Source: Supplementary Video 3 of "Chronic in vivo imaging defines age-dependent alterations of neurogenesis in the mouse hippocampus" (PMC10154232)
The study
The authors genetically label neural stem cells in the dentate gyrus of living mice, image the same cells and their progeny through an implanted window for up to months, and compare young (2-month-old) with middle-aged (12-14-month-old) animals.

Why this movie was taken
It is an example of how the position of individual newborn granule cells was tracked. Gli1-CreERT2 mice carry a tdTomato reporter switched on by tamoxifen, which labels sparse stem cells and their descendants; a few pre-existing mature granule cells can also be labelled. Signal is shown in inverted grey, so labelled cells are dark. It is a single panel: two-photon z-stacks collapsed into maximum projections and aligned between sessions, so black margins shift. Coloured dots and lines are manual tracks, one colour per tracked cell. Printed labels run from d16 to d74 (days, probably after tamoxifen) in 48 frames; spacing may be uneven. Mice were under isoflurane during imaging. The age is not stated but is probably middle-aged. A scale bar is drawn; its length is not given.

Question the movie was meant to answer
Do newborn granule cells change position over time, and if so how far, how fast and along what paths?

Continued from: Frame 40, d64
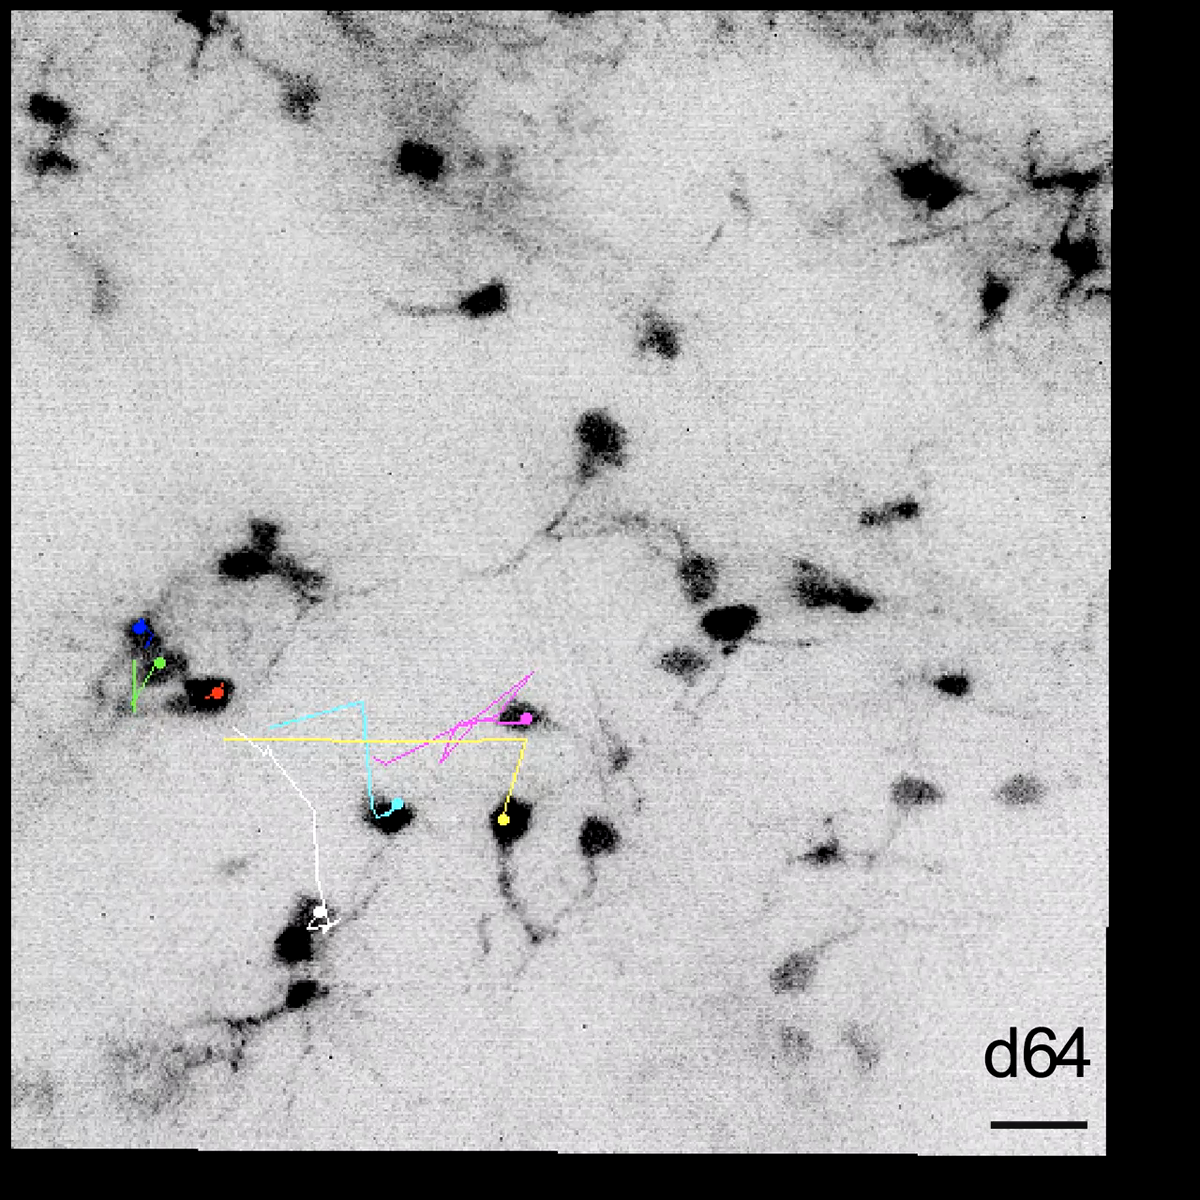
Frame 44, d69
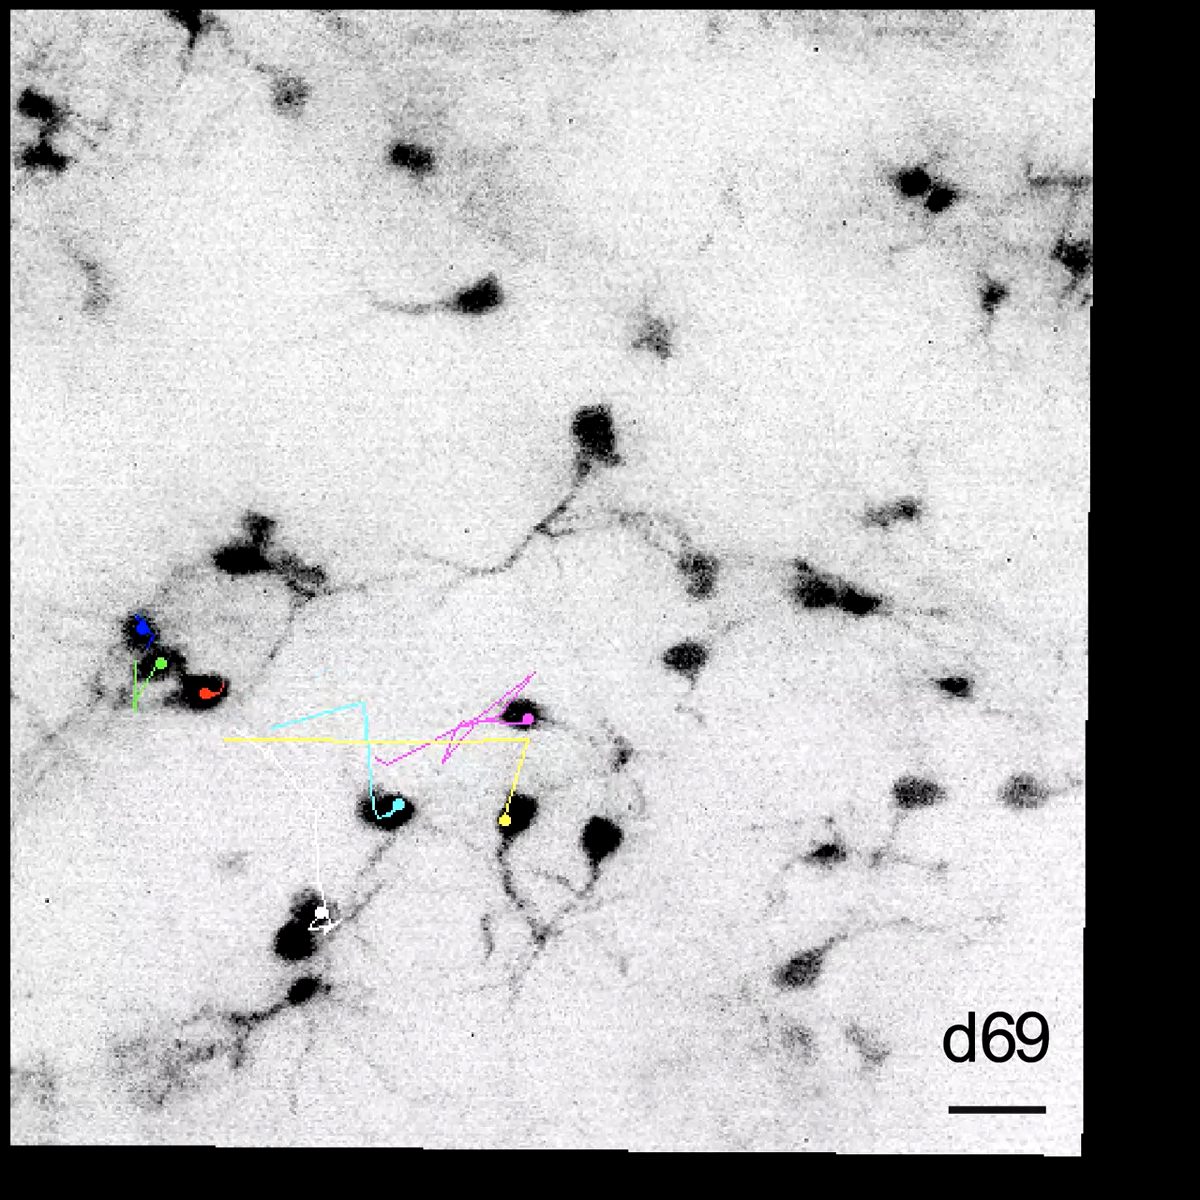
The tracked newborn cells stay settled, but the system loses a young cell nearby. A strongly tdTomato-positive untracked soma beside the central stem-like cell is intact through d65, gone by d66 and still absent at d69. It was not a long-established cell: it first became distinct around d42, strengthened from d45 and bore two thin processes by d60. It was therefore probably a newborn neuron that had begun to differentiate, lost more than three weeks after it appeared. Its close neighbours keep their places, and one just below sharpens, so a depth change is a poor explanation, and no matching soma appears elsewhere. In other work most newborn hippocampal cells undergo apoptosis and are rapidly engulfed by microglia (PMC7044727), often in their first few weeks (PMC6790299). Death and clearance are most likely here, although no fragments or microglia are visible.

Another untracked cell, near the upper edge, looks like two touching, rounded bodies at d69. It was already notched at d65 and d66, and its surrounding processes fade at d69, so two overlapping cells have probably become separable rather than divided.

The second cell's process and its neighbour's are now clearer, with fine branches beyond their meeting point. One untracked neuron's process is visible for about two bars instead of one. Dendrite growth is plausible, but contrast rises across that region. The marker on the parent shifts only slightly, so departure remains unsupported.

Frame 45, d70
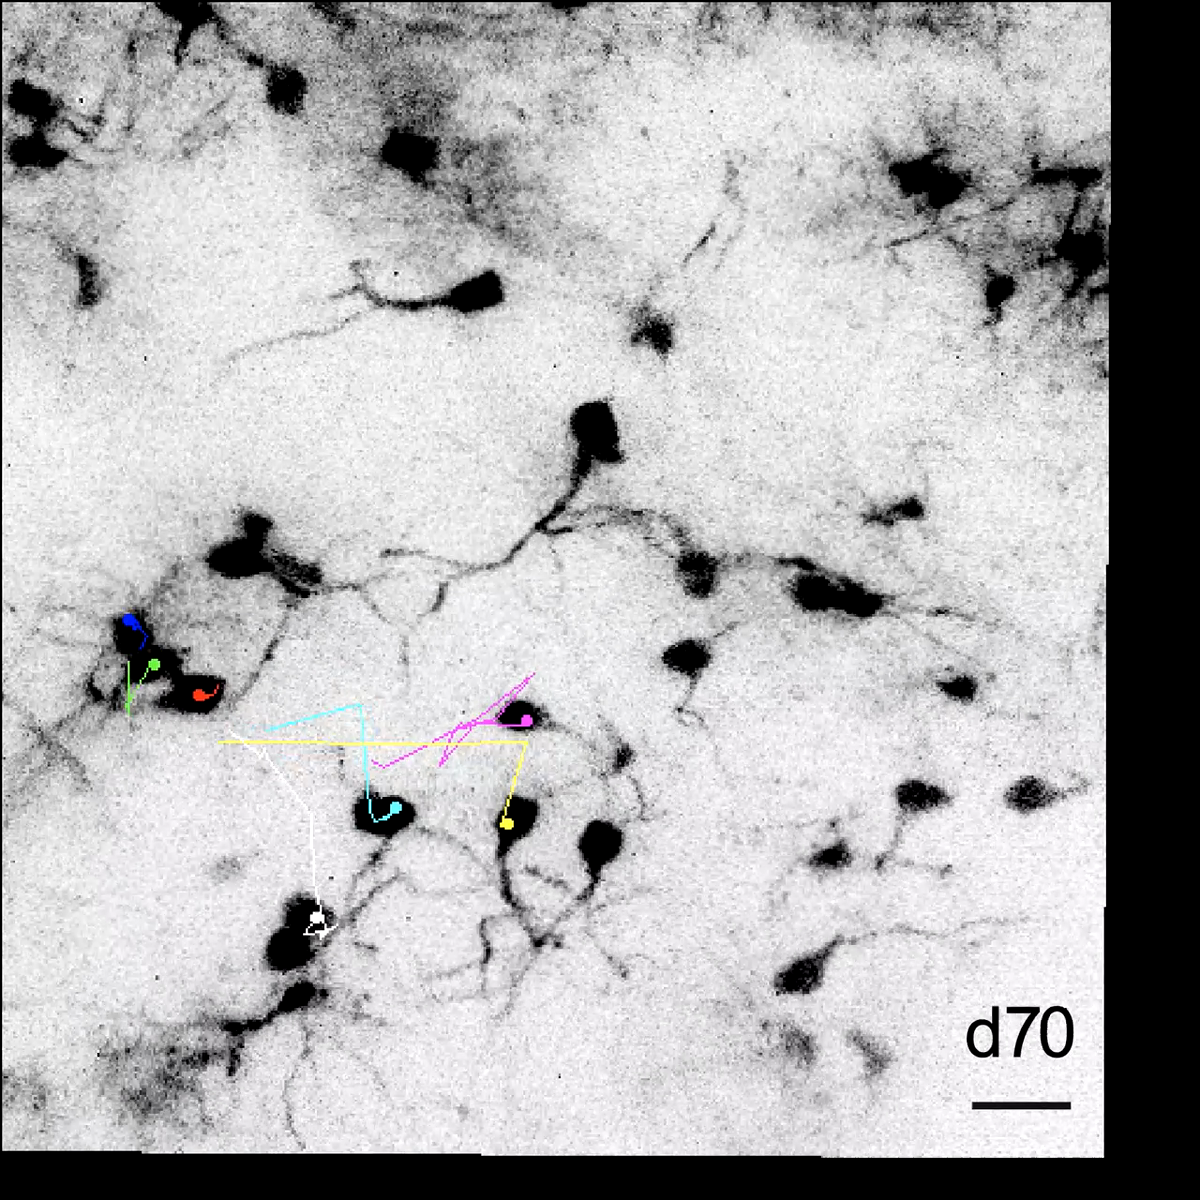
The newborn cells remain settled, and this higher-contrast session mainly shows how elaborate their arbors have become. Their markers shift by at most about a tenth of a bar, broadly with nearby untracked somata, so none has resumed migrating and the marker on the parent still has not departed. The sibling's soma now clearly bears two processes. A thick, branching one runs toward the first daughter's pair, alongside that pair's own older process, and a finer one arches toward the second cell. The cell first tracked at d36 also has a slender process leaving its soma, about a bar long, although its far end may cross a neighbour. Around the second cell and its neighbour, branched processes are easier to follow, as expected of differentiating granule neurons. Untracked cells across the field gain branches too, and one reveals a forked process over two bars long, so most of this is better detection rather than overnight growth.

The two rounded bodies that separated at d69 appear as one irregular mass with processes again, weakening the case for a division there. No soma has reappeared for the cell lost at d66 despite the stronger signal, which favours true loss.

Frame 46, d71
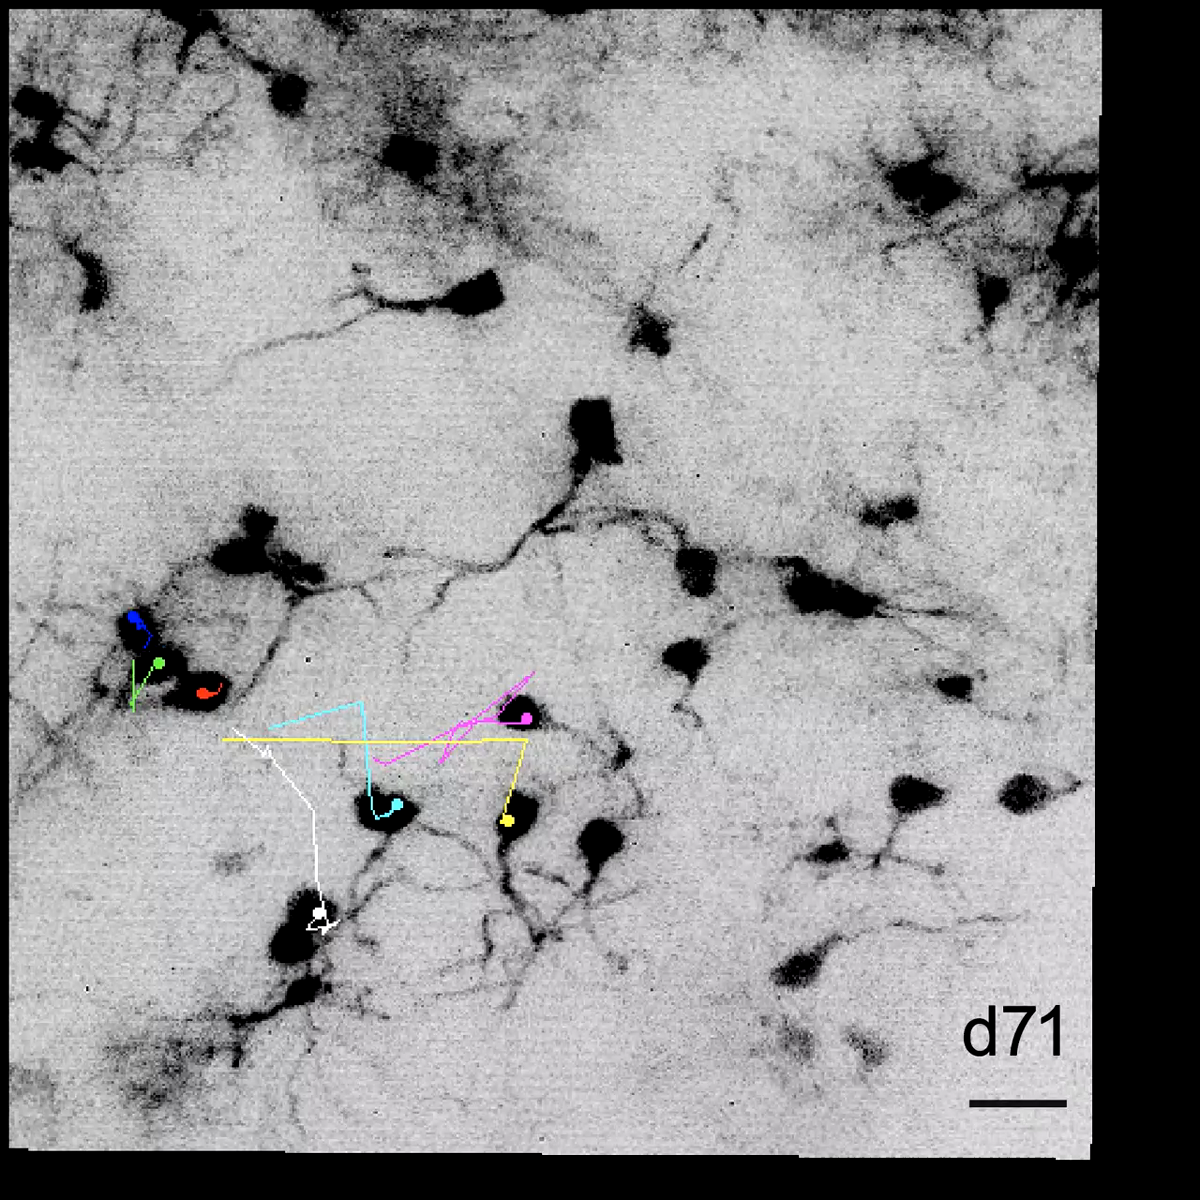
The newborn granule cells stay in place and keep their main branches from d70 to d71, as expected of neurons that have stopped migrating and are consolidating their arbors. Every tracked cell shifts by less than a tenth of a bar, in step with nearby somata. The second cell's process still bends toward its neighbour's, and the sibling's branches follow the same paths, so this framework is not rebuilt overnight. Slower growth or turnover of fine twigs could still be missed.

A faint process now joins a small untracked soma to the fork of the neuron beside it, but crossing in the depth projection is as likely as outgrowth.

The three latest-tracked cells remain tightly clustered. The parent's original process can no longer be assigned clearly to its soma, so the continued presence of a stem cell there is less certain than I implied at d58.

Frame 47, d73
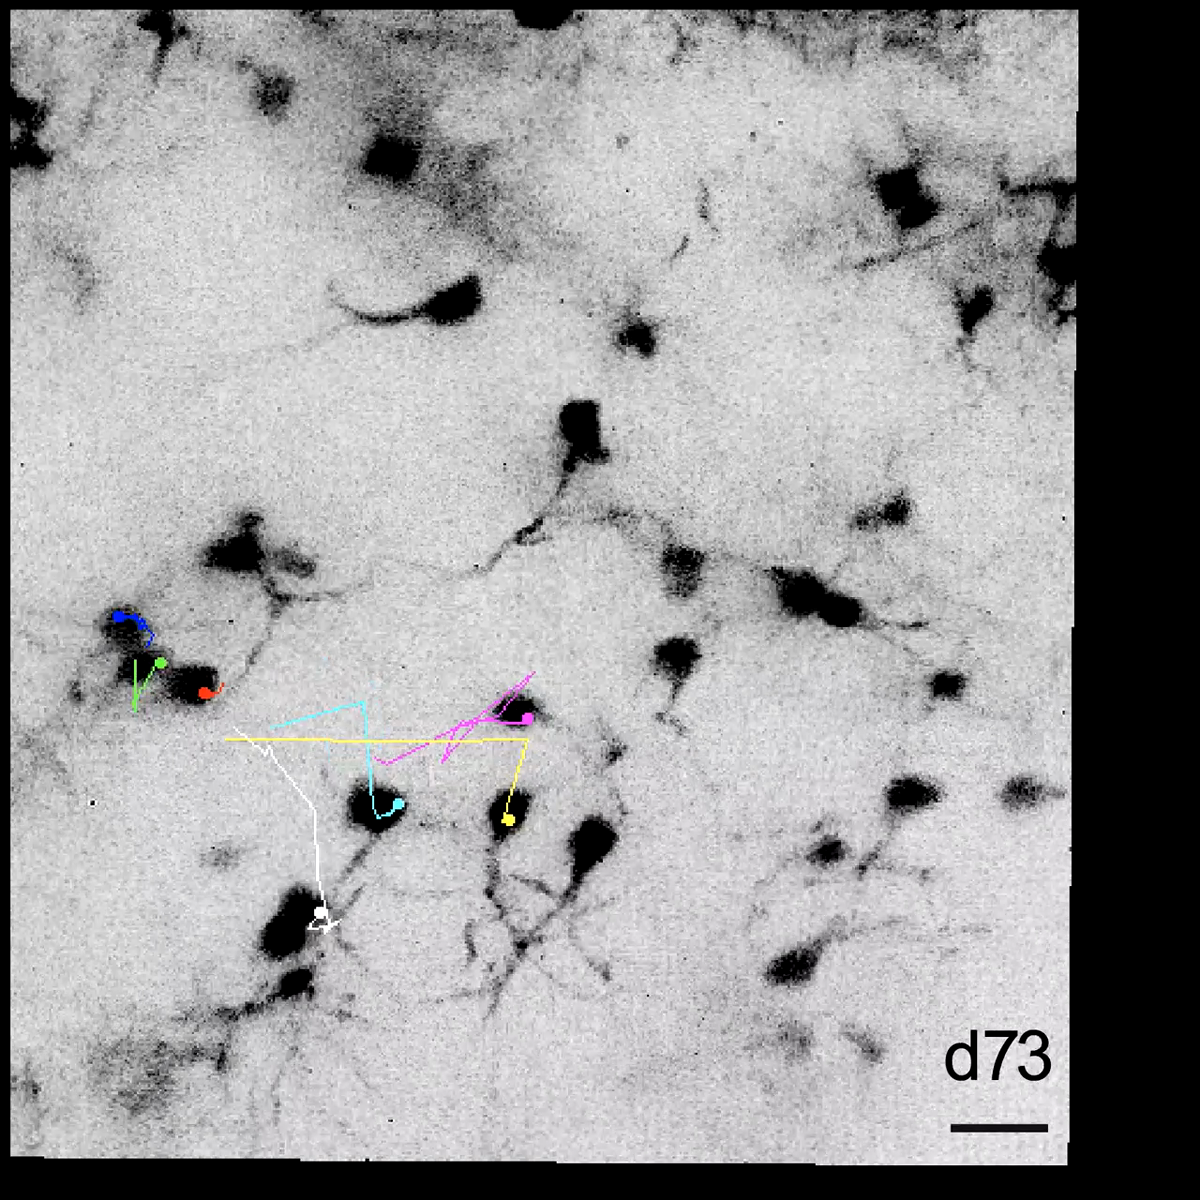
The newborn granule cells remain settled from d71 to d73, with no sign that any has resumed migrating. Nearly all somata shift together by about a tenth to a sixth of a bar. Six markers stay almost still while their somata slide beneath them, and the one that moves simply follows its soma, so this is residual alignment rather than travel.

The main dendrite-like processes also persist. The second cell's process still converges with its neighbour's, and the sibling keeps its thick process. An untracked neuron's process, over two bars long at d71, survives only as a faint broken line along the same course. Fine branches fade across the field, so weaker sampling explains this better than pruning.

One elongated untracked mass now shows two rounded somata with a constriction between them. It was already lobed at d71, so two touching cells have probably become easier to resolve. Near the upper edge, a curved soma almost vanishes as a neighbour pales, making depth sampling likelier than death, though another session is needed.

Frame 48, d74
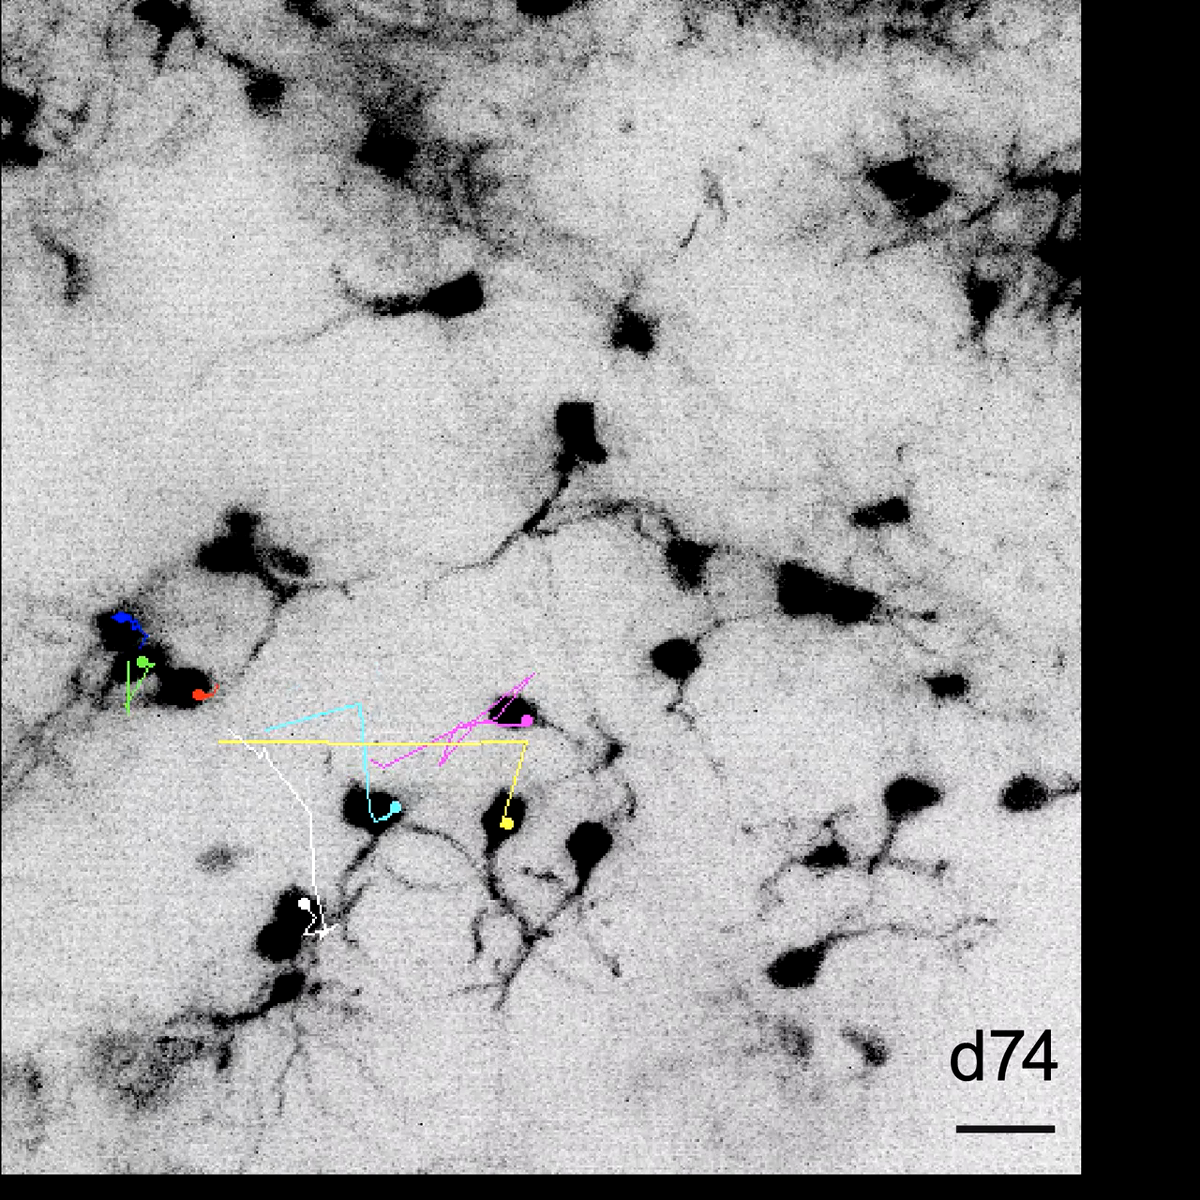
The newborn granule cells end the series settled, each holding its position within an established set of branches. Their somata shift only about a tenth of a bar, with the field. The markers at the first daughter and in the parent's cluster move slightly more, but stay on the same bodies. Stronger signal restores the untracked neuron's long process and a curved soma that was a smudge at d73, so neither pruning nor death is supported. The pair resolved at d73 blurs into one mass again.

The sibling's two processes, including the one arching toward the second cell, and the slender process of the cell first tracked at d36 are as they were at d70 and stand out well. Persistence through the dimmer d73 session suggests early dendrites rather than transient leading processes, although crossings remain possible in projection.

Overall, if the matches hold, the four early cells ended about one and a half to three bars (roughly 30 to 60 µm) sideways from their starts after irregular bursts, mostly before d48. The three later ones stayed within about 10 µm. Movement in depth is not captured by this projection.

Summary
Gli1-lineage stem cells in the dentate gyrus seem to add cells close to home, and their progeny crawl briefly, stop and grow dendrites. At d16 the tdTomato-labelled population was mostly radial stem-like cells. One of them probably added a daughter by d23, while keeping its soma and process. Two small bodies lay beside it at d27-d28, and two tracked cells left its vicinity from d27-d30, travelled in bursts and had largely stopped by d32-d34. Two more were tracked moving mainly between d37 and d47, but their somata were so faint that some steps may be switches between cells. No division was caught, so kinship rests on proximity and timing. After d48 the four stayed settled while their somata became clearer. The second cell had a persistent thin process from d45, the sibling one from about d58-d60 and a second by d70, and the cell first tracked at d36 one by d70. From d52-d54 a later group of three was tracked at the parent's site and hardly dispersed. By d71 the original stem cell could no longer be identified with confidence there.

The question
Yes, some newborn cells changed position. With the movie's 20 µm bar, the four early cells ended about 30 to 60 µm from their first tracked points (d38, d48 and d74 show the paths). They moved in steps of up to about 20 µm per day, with one uncertain 43 µm jump at d29-d30, separated by pauses. Paths were largely sideways to the parent's process, in keeping with the tangential phase of neuroblast migration described elsewhere (PMC5840617), with sharp turns and, in one track, backtracking. The best-supported movement is the first daughter's, whose soma followed a process already present by d27. The sibling's turn at d41 and the reversals of the cell first tracked at d36 are the least secure, because faint bodies lay at or near some track points. The three later cells stayed within about 10 µm. Depth movement is lost in projection.

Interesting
Later progeny disperse less. The early cells travelled within days, whereas the last three stayed clustered for about three weeks where the parent's process had been. The niche may lose its permissive substrate, or these cells may differ in type or include a stem cell giving up its radial form. Confidence is low to moderate, from one lineage. Clonal tracking with vessel labelling, then stem-cell and neuroblast staining, would test it.

A young, untracked cell came and went. It became distinct beside a central stem-like cell around d42, had thin processes by d60, and vanished between d65 and d66 while its neighbours remained; it was still absent at d74. Death after differentiation had begun, followed by clearance, is likely, with high confidence in the loss but less in the cause. Co-imaging microglia and a caspase reporter would help.

Several untracked somata, absent or very faint through d57, became visible together at d58, then darkened and bear processes by d74. Their sudden joint appearance points to changed depth or detection, while the later strengthening suggests maturing neurons from other stem cells. Confidence is moderate. The original z-stacks and birthdating with EdU would distinguish these.

